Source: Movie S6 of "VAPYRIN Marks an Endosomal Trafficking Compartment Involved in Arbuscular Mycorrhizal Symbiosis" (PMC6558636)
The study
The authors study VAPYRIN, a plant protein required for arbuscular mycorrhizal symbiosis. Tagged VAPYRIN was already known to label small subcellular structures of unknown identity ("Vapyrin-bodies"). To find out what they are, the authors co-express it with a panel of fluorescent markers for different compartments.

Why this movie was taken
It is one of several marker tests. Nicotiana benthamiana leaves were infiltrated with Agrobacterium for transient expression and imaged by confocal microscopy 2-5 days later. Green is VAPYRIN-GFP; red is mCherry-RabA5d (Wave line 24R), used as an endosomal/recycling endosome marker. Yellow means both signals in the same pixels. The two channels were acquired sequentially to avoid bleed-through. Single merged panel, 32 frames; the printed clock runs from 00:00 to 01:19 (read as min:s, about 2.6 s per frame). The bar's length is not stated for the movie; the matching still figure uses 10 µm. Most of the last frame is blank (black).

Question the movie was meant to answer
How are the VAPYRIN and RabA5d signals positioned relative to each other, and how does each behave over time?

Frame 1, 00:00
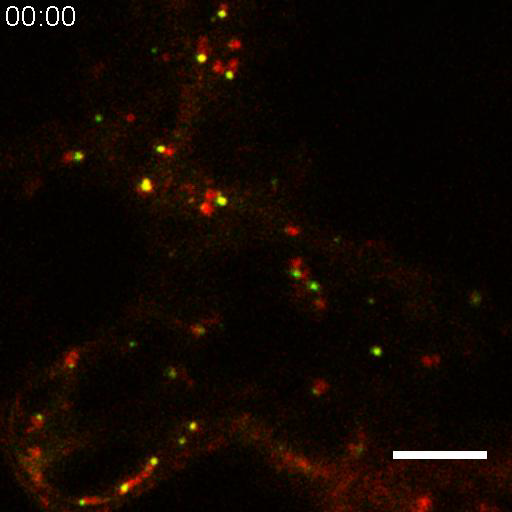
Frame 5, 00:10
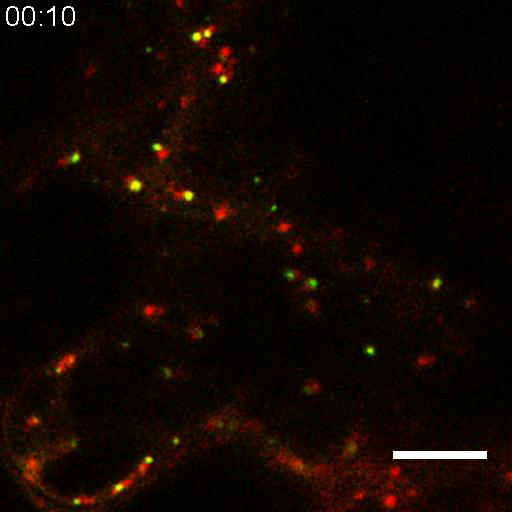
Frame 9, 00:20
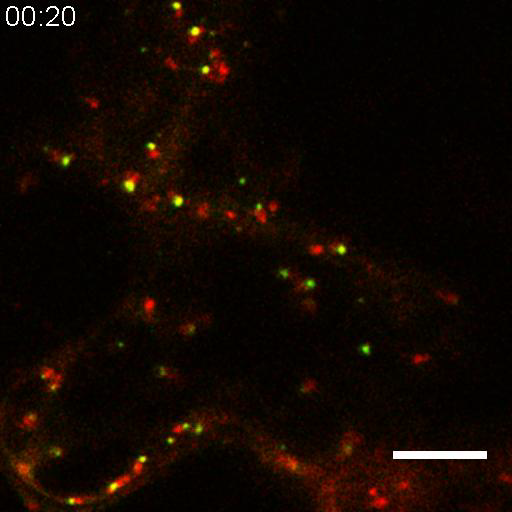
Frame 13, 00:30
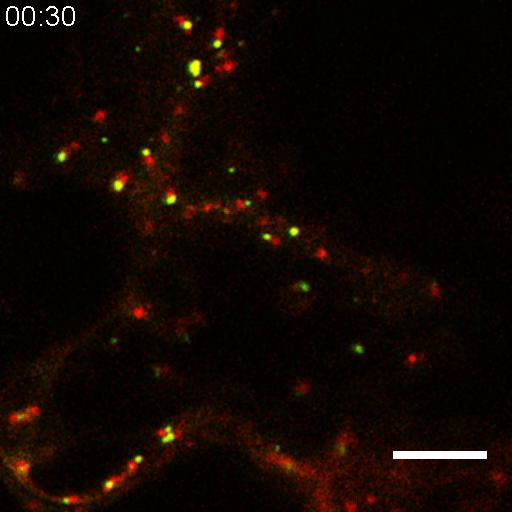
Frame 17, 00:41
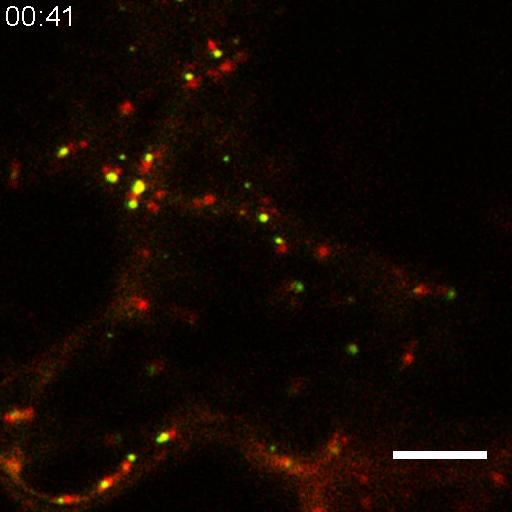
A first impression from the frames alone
VAPYRIN bodies and RabA5d compartments dock side by side through a flexible, reversible contact rather than sharing one compartment. Frames: many VAPYRIN bodies have a distinct RabA5d compartment at their flank. Pairs travel together while RabA5d swings round the body, and partners are lost (frames 4-5, 22-23) or gained (frames 7-8). Earlier measurement in the notes: flanking exceeds displaced-position controls and is commoner than in the sister movies with other markers. Inference: this behaves like a membrane contact or tether between two compartments, which a merged-pixel colocalisation score would miss or misread as partial overlap. VAPYRIN's protein-binding domains make a tethering role plausible, but the movie does not test it.

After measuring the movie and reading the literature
VAPYRIN bodies travel paired with RabA5d compartments
In one filmed leaf area, half of the well-tracked VAPYRIN dots travel with a separate RabA5d-labelled dot about 0.8 micrometres away, as the source paper itself measured; a tether or reversible docking is not shown.

In this one movie, half of the well-tracked VAPYRIN bodies travel with a RabA5d compartment at their side: 19 of 38 keep the same partner for at least five frames, against 2 to 7 of 38 when the red tracks are shifted in time. The first reader saw the pairing correctly. The reversible docking is not established. Of 22 such contacts, none ends in a tracked separation and two begin with a tracked approach, only one of them robust to how red is corrected, which is no better than the controls. Twenty contacts have no tracked start or end. Broken tracks can hide losses: following the central body by hand shows one partner leaving at frames 3-4. The loss claimed at frames 22-23 could not be confirmed.

The pairing itself passes several tests. Red lies within 10 pixels of 57% of body detections, against 13% at displaced positions. Moving pairs have a velocity correlation of 0.79, falling to 0.40 and then about 0.3 for more distant neighbours. Three of 25 pairs last all 31 complete frames, at a typical spacing of 7.6 pixels, about 0.82 µm if the bar is 10 µm; 14 of 25 turn by 60 degrees or more, though I had no noise control for angle. Channel shift, lag and halo do not explain it. The gap is less clean with a weaker red correction.

RabD2b and Golgi compartments also flank the bodies above chance with weaker co-travel, and their contact times hardly exceed controls. Flanking is therefore not peculiar to RabA5d.

The paper already reports the core. It states that RabA5d shows association in addition to co-localization, follows pairs for at least ten frames, and plots a mean distance of 0.79 µm in Figure 5. Figure S8 separates adjacent from overlapping objects, so the authors did not miss the association.

The cause of pairing is untested. Neighbouring zones of one trans-Golgi unit, or a Golgi-endosome cluster, would look the same, and adjacent zones and separating parts of the plant TGN are known. A tether needs mutants and electron microscopy. Whether the bodies also carry RabA5d cannot be told, because their red scales with green here and in two sister movies but not in the Golgi movie. I conclude that this is a real association already measured in the source, with an unproven claim of reversible contact added.

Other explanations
1. VAPYRIN-made flexible, reversible tether (about 7%). For: near-constant spacing, angle changes, a VAP domain. Against: 0 of 22 tracked separations and 2 of 22 gains, no better than controls; Golgi and RabD2b compartments also flank bodies, so pairing is not RabA5d-specific; VAPYRIN is overexpressed; 0.8 µm between centres does not show a contact.
2. Shared streaming or crowding as the whole explanation (about 10%). For: neighbours at 10-40 px still correlate at 0.3-0.4, time-shifted controls produce some long runs, and single gains or losses may be passing encounters. Against: 19 of 38 vs 2-7 of 38 paired tracks, 0.79 correlation.
3. Channel shift, sequential lag or halo (about 5%). Against: varied orientation, no alignment with motion, low halo.
Separate question, whether RabA5d also sits on the bodies: cannot tell. Red at body centres rises with green in S3, S4 and S6 but not S5, and falls with it on one isolated body (242 to 115 green, 167 to 80 red). Bleed-through, display processing or real RabA5d all fit.

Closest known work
Nearest: PMC6558636, the source (opened): same association, co-tracking and distance. Left over as new: only angle changes, one loss and one or two gains, none beyond controls. PMC7997971 (opened passages): side-by-side zones on one plant TGN, Golgi-adjacent TGN, and parts separating with VAMP721; same kind of adjacency, but no VAPYRIN or RabA5d. PMC9188535 (opened passages): review of Golgi-associated and independent TGN; RABA5c mostly on separate vesicles. PMC6599036, PMC9991063 (not opened, abstracts): VAPYRIN puncta and infectosome with LIN and RPG. PMC6355705, PMC12127668 (not opened, abstracts): plant VAP27 contact sites, the basis of the tether analogy only.

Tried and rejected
Channel misregistration, capture lag and subtraction halo rejected. Pure crowding rejected as the whole cause. Reversibility tested by counting tracked separations and gains: 0 and 2 of 22, not above controls; the test misses losses when a track breaks, as at the central body, so it limits the claim and does not disprove exchange. The tracker lost the saturated central body, so it was followed by seed. Seeded following of a far-strand body failed and of the frames 12-20 'swing pair' was unreliable from frame 18, so neither is counted. Time-shift controls share parking sites and are conservative.

